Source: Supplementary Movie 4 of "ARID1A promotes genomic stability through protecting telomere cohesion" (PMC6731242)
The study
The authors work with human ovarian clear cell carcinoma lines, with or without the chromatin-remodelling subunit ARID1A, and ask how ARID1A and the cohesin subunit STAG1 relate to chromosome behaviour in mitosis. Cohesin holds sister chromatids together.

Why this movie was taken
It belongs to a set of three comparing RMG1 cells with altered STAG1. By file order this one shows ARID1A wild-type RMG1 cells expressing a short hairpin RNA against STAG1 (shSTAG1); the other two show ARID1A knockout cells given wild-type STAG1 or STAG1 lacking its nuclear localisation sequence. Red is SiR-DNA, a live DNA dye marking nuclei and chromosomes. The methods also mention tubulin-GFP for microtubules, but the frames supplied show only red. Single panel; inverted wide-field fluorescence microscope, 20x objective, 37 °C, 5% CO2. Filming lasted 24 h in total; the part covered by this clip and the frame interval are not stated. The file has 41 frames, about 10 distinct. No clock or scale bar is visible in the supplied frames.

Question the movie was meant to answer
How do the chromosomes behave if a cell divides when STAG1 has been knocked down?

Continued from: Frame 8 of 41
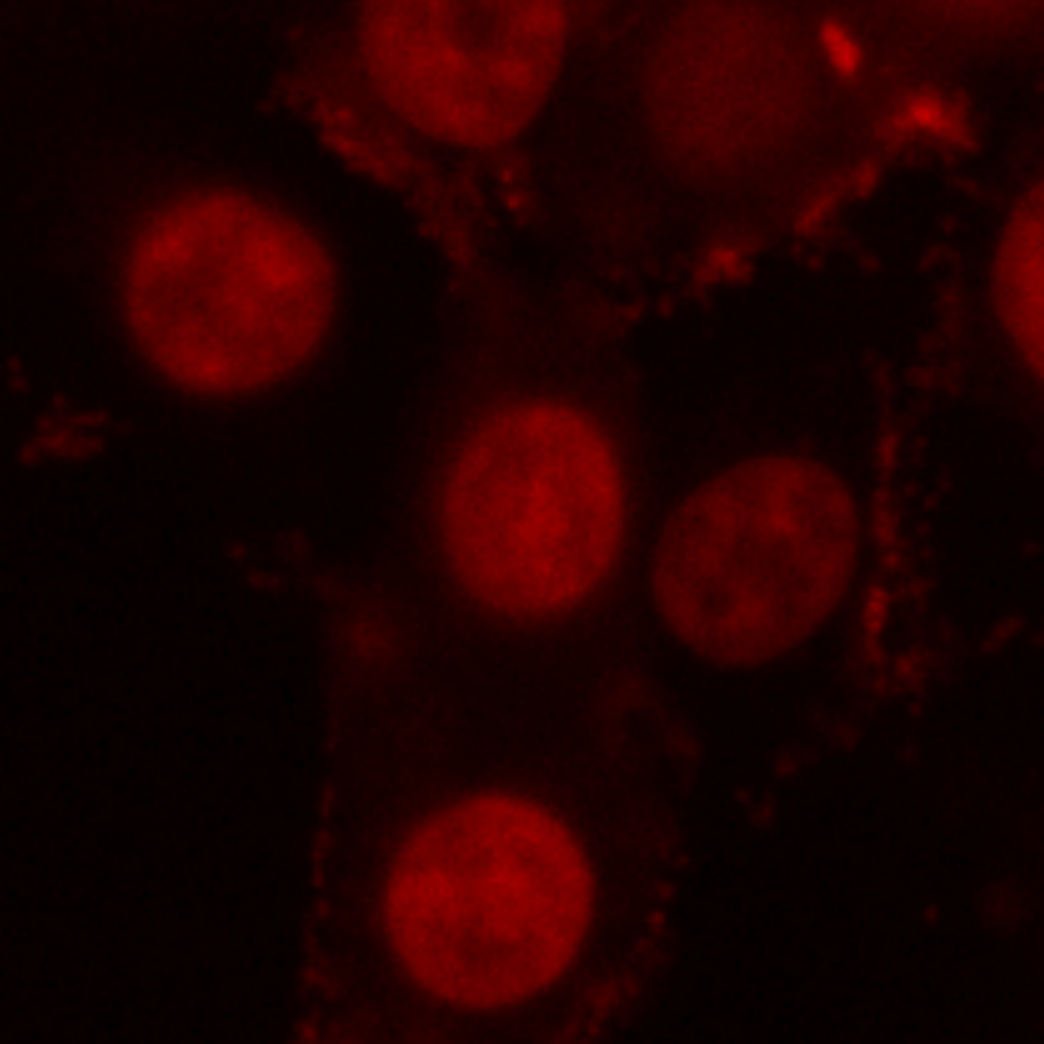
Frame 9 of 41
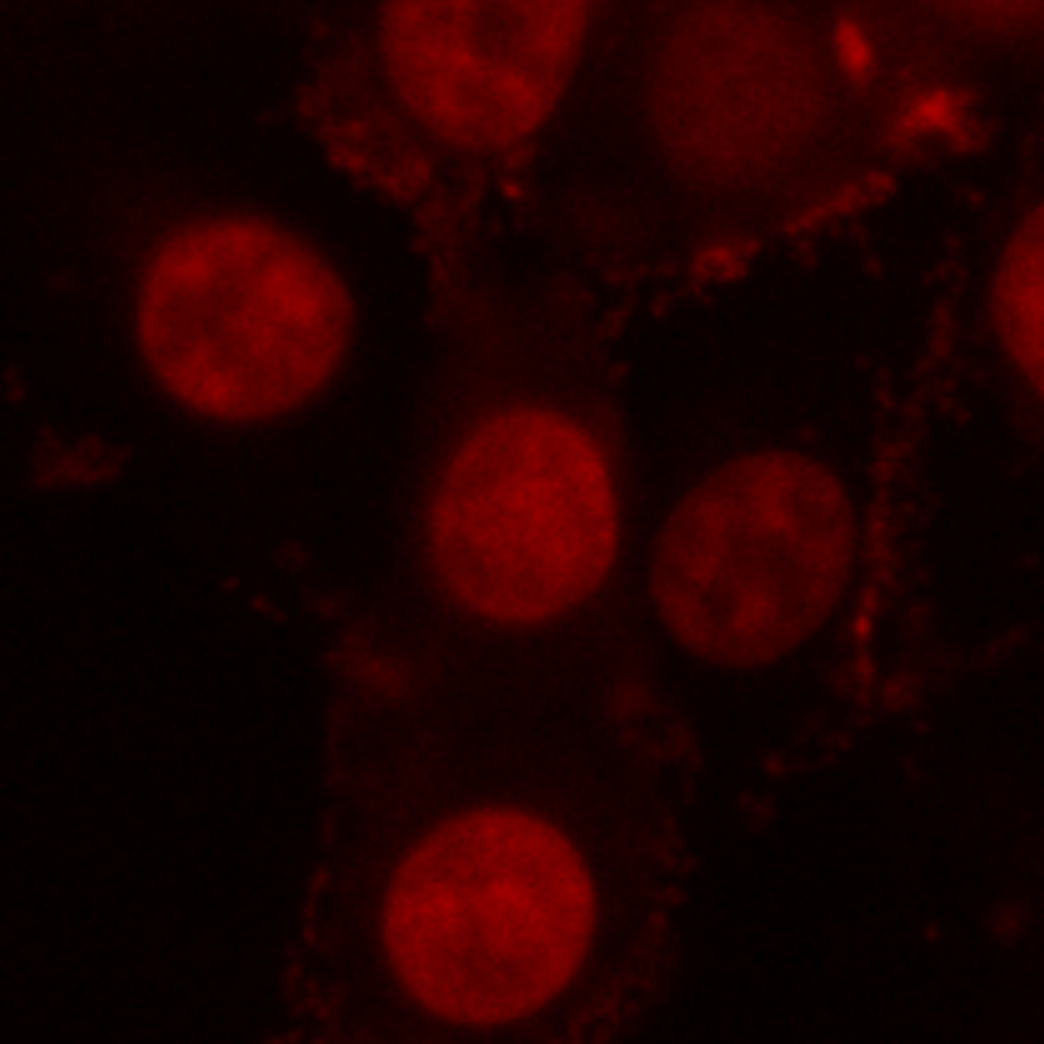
The cells remain in interphase, and the main event is that the upper-left cell's nucleus continues toward the central nucleus, closing the gap by more than a tenth of a nuclear diameter. Nearly all of that comes from the upper-left nucleus; the central one adds very little. The right-hand nucleus again barely moves and the lowest nucleus moves away from the group, so drift alone cannot explain these unequal paths. Crawling or cytoskeletal pulling on the nuclei remains likely. The central and right-hand nuclei, which had been drawing together, have stopped approaching. The lowest nucleus has also stopped turning, abruptly after its large swing one frame ago.

The upper-left nucleus carries its bright chromatin patches along in nearly the same arrangement, with a dye-poor area between them that may be a nucleolus. It is therefore moving without much turning. The central nucleus stays evenly grained and smooth-edged, with its side facing the right-hand cell still flattened, and it has not clearly shrunk. Nothing indicates condensation, so segregation after STAG1 knockdown is still untested.

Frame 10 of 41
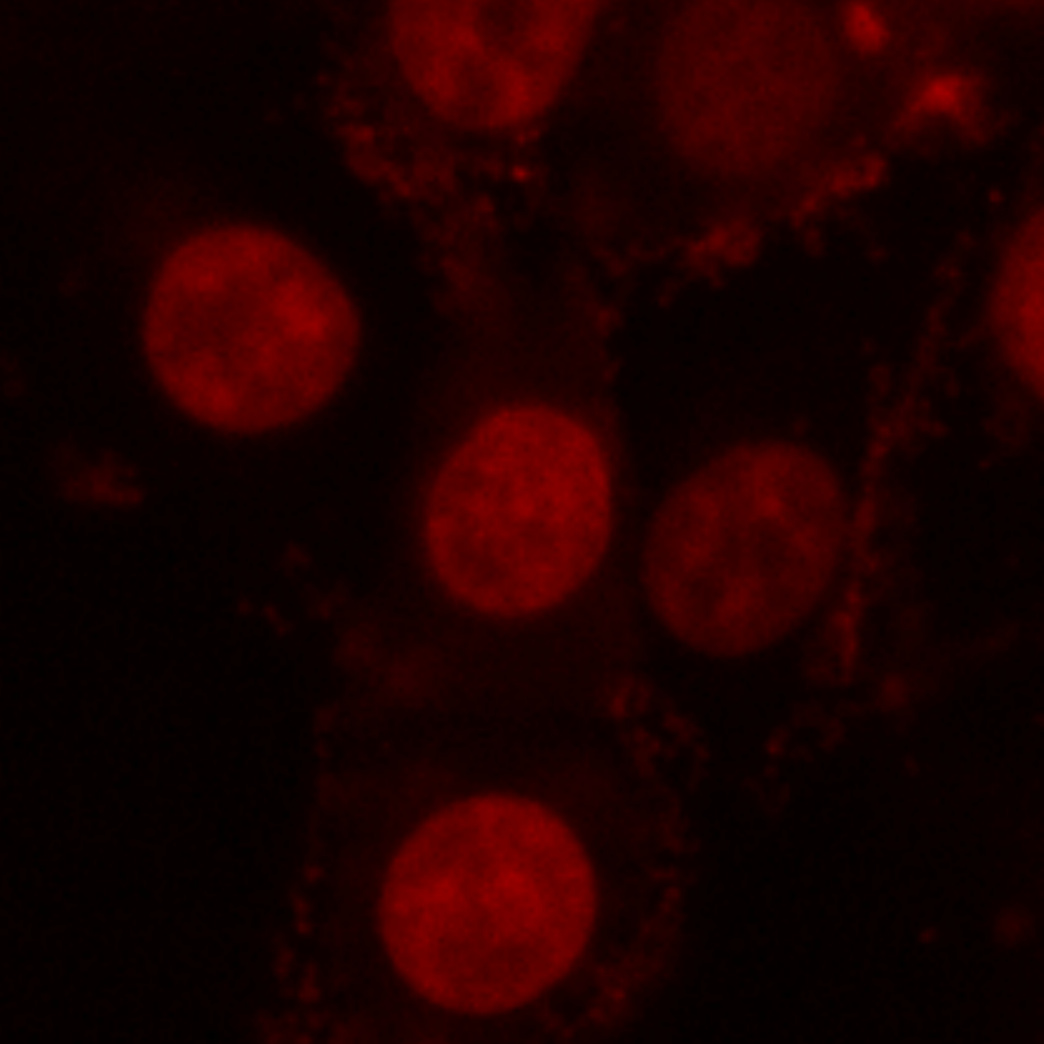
The cells are still in interphase, and the upper-left cell keeps closing on the central one, so that the two nuclei are now nearer than at any earlier point. Its nucleus advances against the direction taken by the others, and the patchy material on its outer side moves in with it, so the whole cell is probably crawling rather than only its nucleus being pulled. The central, right-hand and lowest nuclei shift in broadly the same direction, which may be partly drift. The lowest cell thus reverses its move away from the group, and its nucleus still does not turn.

The central nucleus looks more mottled, with small bright specks and darker gaps, more strongly than in any earlier frame. All the well-focused nuclei look crisper in this frame, so better focus explains part of it, but the central nucleus changes more than its neighbours. Early condensation could add to this. Its pattern has come and gone before, it has no threads, and it keeps its size and smooth outline, so prophase still cannot be called. The top nucleus shows its dye-poor hole clearly, consistent with an intact nucleolus. No chromosomes have yet been pulled on by a spindle, so these frames cannot show how STAG1 knockdown affects segregation.

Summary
Before a cell divides, its genome stays unfolded in an intact nucleus while cohesin holds the replicated sister chromatids together. At mitosis, condensin folds the chromosomes, the spindle pulls on each pair, and separase cuts cohesin so the sisters can part. The RMG1 cells never visibly reach that stage in the frames that carry an image (1–10; real times unknown). Frame 11 shows only a strip and frames 12–41 are blank in this copy. The nuclei keep smooth, continuous outlines, and none forms threads or a metaphase plate. Dye-poor holes, probably nucleoli, in the right-hand nucleus (throughout) and top nucleus (frames 8–10) also fit interphase.

The cells do rearrange. The gap between the central and upper-left nuclei widens by over a quarter of a nuclear diameter from frame 1 to 4, holds, then closes from frame 6 to 10 to less than at the start. The central and right-hand nuclei draw together until frame 8. Drift contributes, but these changing distances point to crawling or cytoskeletal pulling. The lowest nucleus turns by about 110° in one direction, mostly between frames 4 and 8, then stops. The central nucleus changes texture reversibly (frames 4–6) and is most mottled in frame 10; focus or tilting explains most of this, though an early step toward prophase in frame 10 is not excluded.

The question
The frames do not answer it. No cell enters mitosis in frames 1–10, so chromosomes cannot be watched aligning, separating, lagging or forming bridges with STAG1 reduced. The companion ARID1A-knockout movies, given wild-type or mislocalised STAG1, have about 41 distinct images each, and in both a cell condenses its chromosomes roughly halfway through and divides later. If this movie was cut the same way, its division would lie in the missing part, so the absence of mitosis here does not suggest arrest. The rounded nuclei without clear micronuclei suggest no gross damage from earlier divisions, but this is weak evidence: few cells are visible, and knockdown depth and division history are unknown.

Two points matter for reading the complete movie. In other cancer lines, losing STAG1 abolishes cohesion when STAG2 is mutated but not when STAG2 is intact [PMC5531830], so any defect here may be subtle or confined to particular chromosome regions. SiR-DNA itself lowers mitotic entry [PMC5962532] and, when illuminated, can cause anaphase bridges [PMC10509460]. An answer needs complete divisions compared with control-shRNA cells imaged at the same dye dose and light.

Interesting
The lowest nucleus rotates in bursts while keeping its chromatin pattern, so I am confident the turning is real. Dynein or actin acting through LINC complexes could drive it, perhaps as the cell changes shape. Brief nocodazole or latrunculin treatment, or LINC disruption, would separate these.

The central nucleus does the opposite: its chromatin pattern does not persist from one frame to the next, while its neighbours' patterns do. It may be tilting out of plane in a thicker cell, or have more mobile, replicating chromatin. A fast z-stack with a PCNA marker would tell.

The upper-left cell reverses direction, and patchy material on its outer side moves in with it. This could be exploratory crawling or a response to neighbours. Tracking with a membrane marker and fixed fiducials, in control and shSTAG1 cells, would test it.

The right-hand nucleus holds only about half the dye signal of the lowest one although it is in focus, which could mean G1 against G2 DNA content or unequal dye loading. The nucleus between the top and far-right cells is also dim, with blurred edges throughout, so it lies out of focus, but blur alone may not explain how dim it is. A z-stack, DNA content measurement, or dye loading with verapamil to block efflux would separate these.

SiR-DNA also gives ragged signal along probable cell edges, and an intense rod beside the dim nucleus shortens into a compact body by frame 6. These may be dye on membrane or debris, dye trapped in vesicles, or extracellular DNA; my confidence in any one is low. DNase treatment, plus membrane and lysosome markers, would distinguish them.

